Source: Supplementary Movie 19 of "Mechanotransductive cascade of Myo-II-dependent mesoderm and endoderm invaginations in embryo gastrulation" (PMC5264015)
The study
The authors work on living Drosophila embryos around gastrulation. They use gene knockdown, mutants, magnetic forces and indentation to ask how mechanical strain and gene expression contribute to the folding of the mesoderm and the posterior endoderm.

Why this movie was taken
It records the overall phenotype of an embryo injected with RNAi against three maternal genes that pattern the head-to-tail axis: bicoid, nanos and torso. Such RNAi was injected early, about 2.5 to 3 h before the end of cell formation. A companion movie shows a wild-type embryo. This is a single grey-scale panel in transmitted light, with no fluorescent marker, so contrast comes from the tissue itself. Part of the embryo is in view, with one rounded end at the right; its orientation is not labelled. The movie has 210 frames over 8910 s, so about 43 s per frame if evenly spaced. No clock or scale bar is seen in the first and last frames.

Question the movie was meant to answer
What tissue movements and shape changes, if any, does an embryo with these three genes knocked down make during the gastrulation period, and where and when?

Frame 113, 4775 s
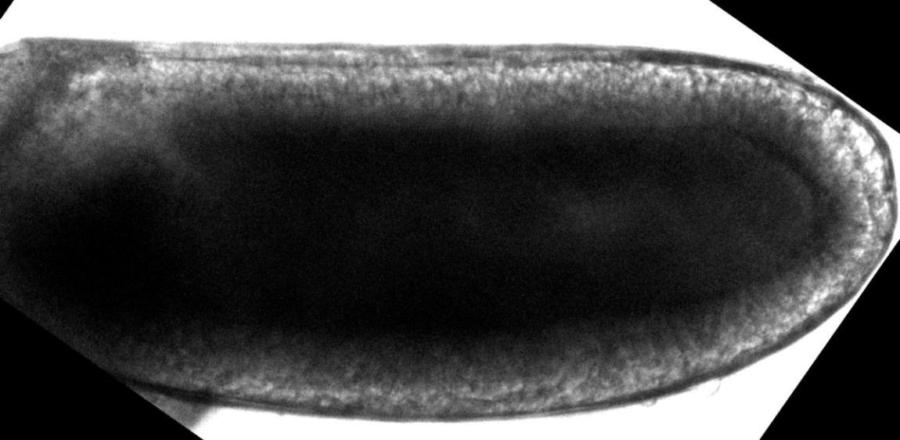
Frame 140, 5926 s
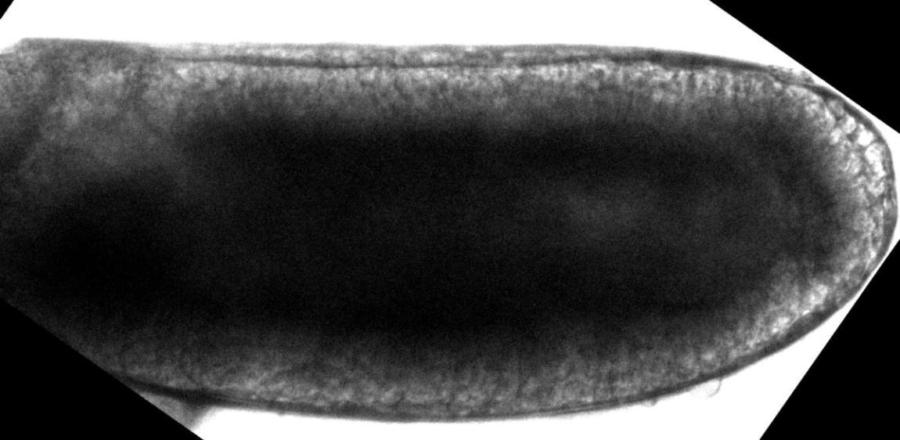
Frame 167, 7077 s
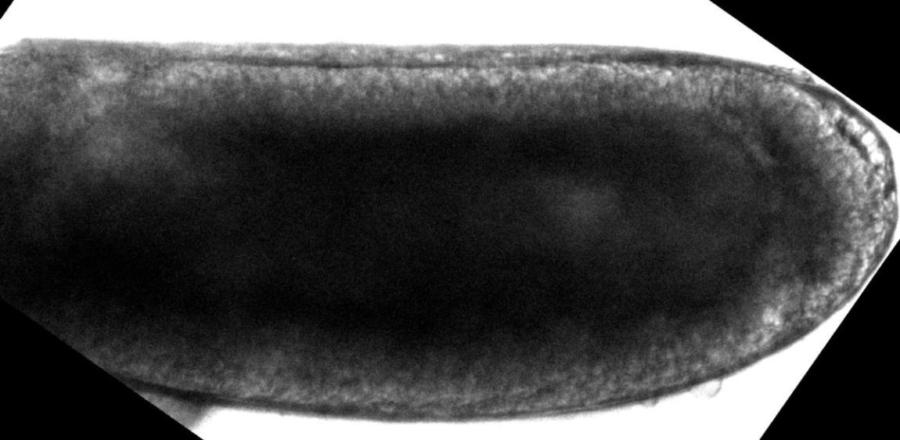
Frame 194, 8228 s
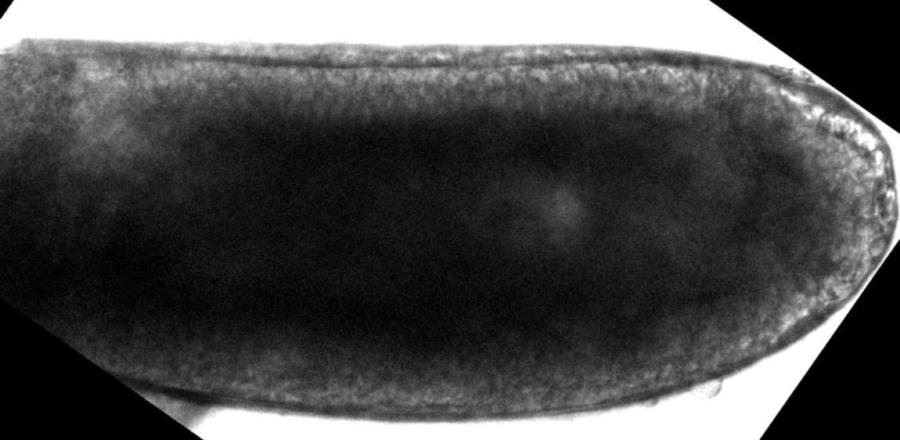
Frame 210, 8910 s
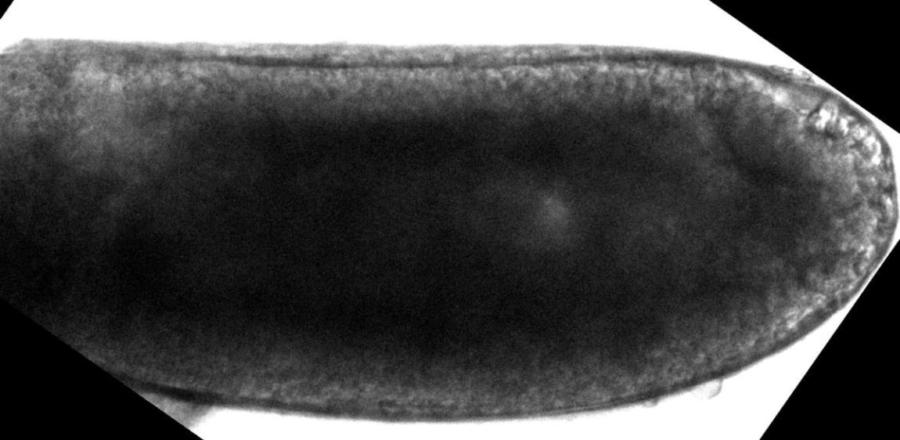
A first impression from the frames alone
A late fold forms and then unfolds on the side away from the pole cells. Seen: the shoulder surface flattens from about 5300 s, a pale wedge projects into the yolk by 5841-6352 s, a notch with a dark line running inward is present at 6608-6864 s, and the layer is nearly smooth again by about 7844 s. Established: normal posterior endoderm folding starts dorsally under the pole cells, and patterned folds usually deepen rather than reverse. Inference: this is either passive buckling of a crowded sheet or an ectopic contraction too weak to become an irreversible fold. It would show that tissue without head-to-tail information can still start a fold but not stabilise it, which bears on the study's strain question. Division-related rounding could also produce it.

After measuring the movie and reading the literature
Late fold where two tissue flows meet
In one fly embryo treated to weaken its head-to-tail signals, tissue from the tail tip and from the belly flows together late and dips into a shallow fold; the surface notch later closes, and tracking gives no clear sign that its two sides move apart again.

What cannot be settled comes first: this is one event in one embryo, in one optical plane, with no myosin or membrane marker. The cause is therefore untested.

The fold itself is real. On the ventral-posterior shoulder the cell surface draws away from the egg membrane from about frame 120, a pale wedge pushes into the yolk, and a notch with a dark inward line is clear at frames 150-165. The mean apical gap there rises from 13 to about 18 px while the flank mean stays at 12-14, a modest change. The basal edge goes from 65 to over 90 px against a steady flank. An image jump at frame 118, perhaps a refocus, blurs the onset, but no jump follows frame 140. The paper's figure confirms the ventral side of the posterior end.

'Unfolds' is half right. The surface notch closes, unevenly, with the gap at baseline only by about frame 200, later than the reader's 7844 s. But the two sides do not clearly move apart. Tissue from the pole and from behind it slides toward the shoulder from about frame 80; ventral trunk tissue moves toward the pole from about frame 138. Over frames 138-165 they approach in 6 of 6 flow estimates. Later the pole side reverses and both move posteriorly: 7 of 9 estimates show no separation, 2 of 9 show 6-8 px. Whether tissue stays inside is open: pale deep tissue is still seen at the end, but the wedge's brightness over the yolk falls back almost to its start.

The best reading, an inference, is a crowding fold where two flows meet. The graded trunk motion looks like weak residual axis extension, which partial knockdown would allow, although the authors score this genotype as lacking it. Against a simple trunk push, the first flattening precedes the trunk flow. Active contraction would also draw tissue from both sides. A pale lobe on the dorsal side at the same time leaves room for an off-plane structure. Rounded cells beside the notch suggest divisions but cannot explain long-range flow.

Wild-type Movie 18 shows no such fold by eye; no second knockdown movie exists. A still in Fig. 6f shows an unmarked bulge opposite the arrows, only a hint.

The paper reports a shallow posterior cup in this genotype, and no germ-band extension to 6000 s, but not this late ventral event in what I read. Late, loose folds that form and reverse are known at the head-trunk border of cephalic-furrow mutants. What is left as new is a place and a pair of flows, in one embryo.

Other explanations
1. Weak or misplaced active contraction or invagination (about 22%). For: flow comes from both sides and flattening precedes trunk flow. Against: no clear wedge-shaped cells seen; trunk flow continues after the notch closes. Untested: no myosin or membrane marker.
2. A three-dimensional fold, mesoderm or internalised cells crossing the focal plane (about 17%). For: a pale lobe with a dark boundary appears on the dorsal side inside the yolk at the same time; the jump at frame 118 may be a refocus. Against: the in-plane approach of both sides continues without a jump after frame 140.
3. Mitotic rounding or cells leaving the sheet as sole cause (about 6%). For: rounded bright cells beside the notch at frames 152-165. Against: does not explain flow over hundreds of pixels.
Local damage: the legend says injection was from the anterior, far from the fold; not otherwise tested.

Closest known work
Nearest: PMC12527948 (opened, passages): mutants without the cephalic furrow form late, loose, variable ectopic folds that fold and unfold faster than the normal furrow. Same kind of event; different place (head-trunk border), genotype and time. Left as new: the ventral-posterior place, this knockdown, and the two flows measured into it, in one embryo.
PMC12527943 (opened, passages): cephalic-furrow loss gives passive buckling, a broad indentation without confined myosin. Same mechanism class as proposed here, but tested there and not here.
PMC5264015 (source, opened): same genotype, shallow posterior cup; no late ventral fold, flow or closing described.
PMC4636290 (opened, passages): tsl and fog mutants lack endoderm invagination; the passages read report no such fold.
PMC7054018 (opened, passages): Bearded mutants, mesoderm unfolds after starting to invaginate; different tissue.
PMC8896829 (search abstract only): mesoderm relaxes if myosin is inhibited early.
Recalled, not tested: classic reports of germ bands thrown into folds when the posterior midgut fails to invaginate.

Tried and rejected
Stage drift and duplicated frames: excluded. Jump at frame 118 as full cause: rejected, as wedge and notch deepen through jump-free frames 141-165; it may still exaggerate the onset. Focus loss during closing: focus metrics in fold, flank, dorsal and pole areas show no large drop. True unfolding: looked for separation after frame 165; 7 of 9 estimates show none, 2 of 9 show 6-8 px, so it is not supported but not excluded. Retained tissue inside: basal edge and late frames for, fading wedge brightness against; left open. Wild-type gap trace: noisy late (maximum up to 34 px), so not usable as a negative; absence in wild type rests on images. No flow measured in wild type, so the flow has no wild-type control.

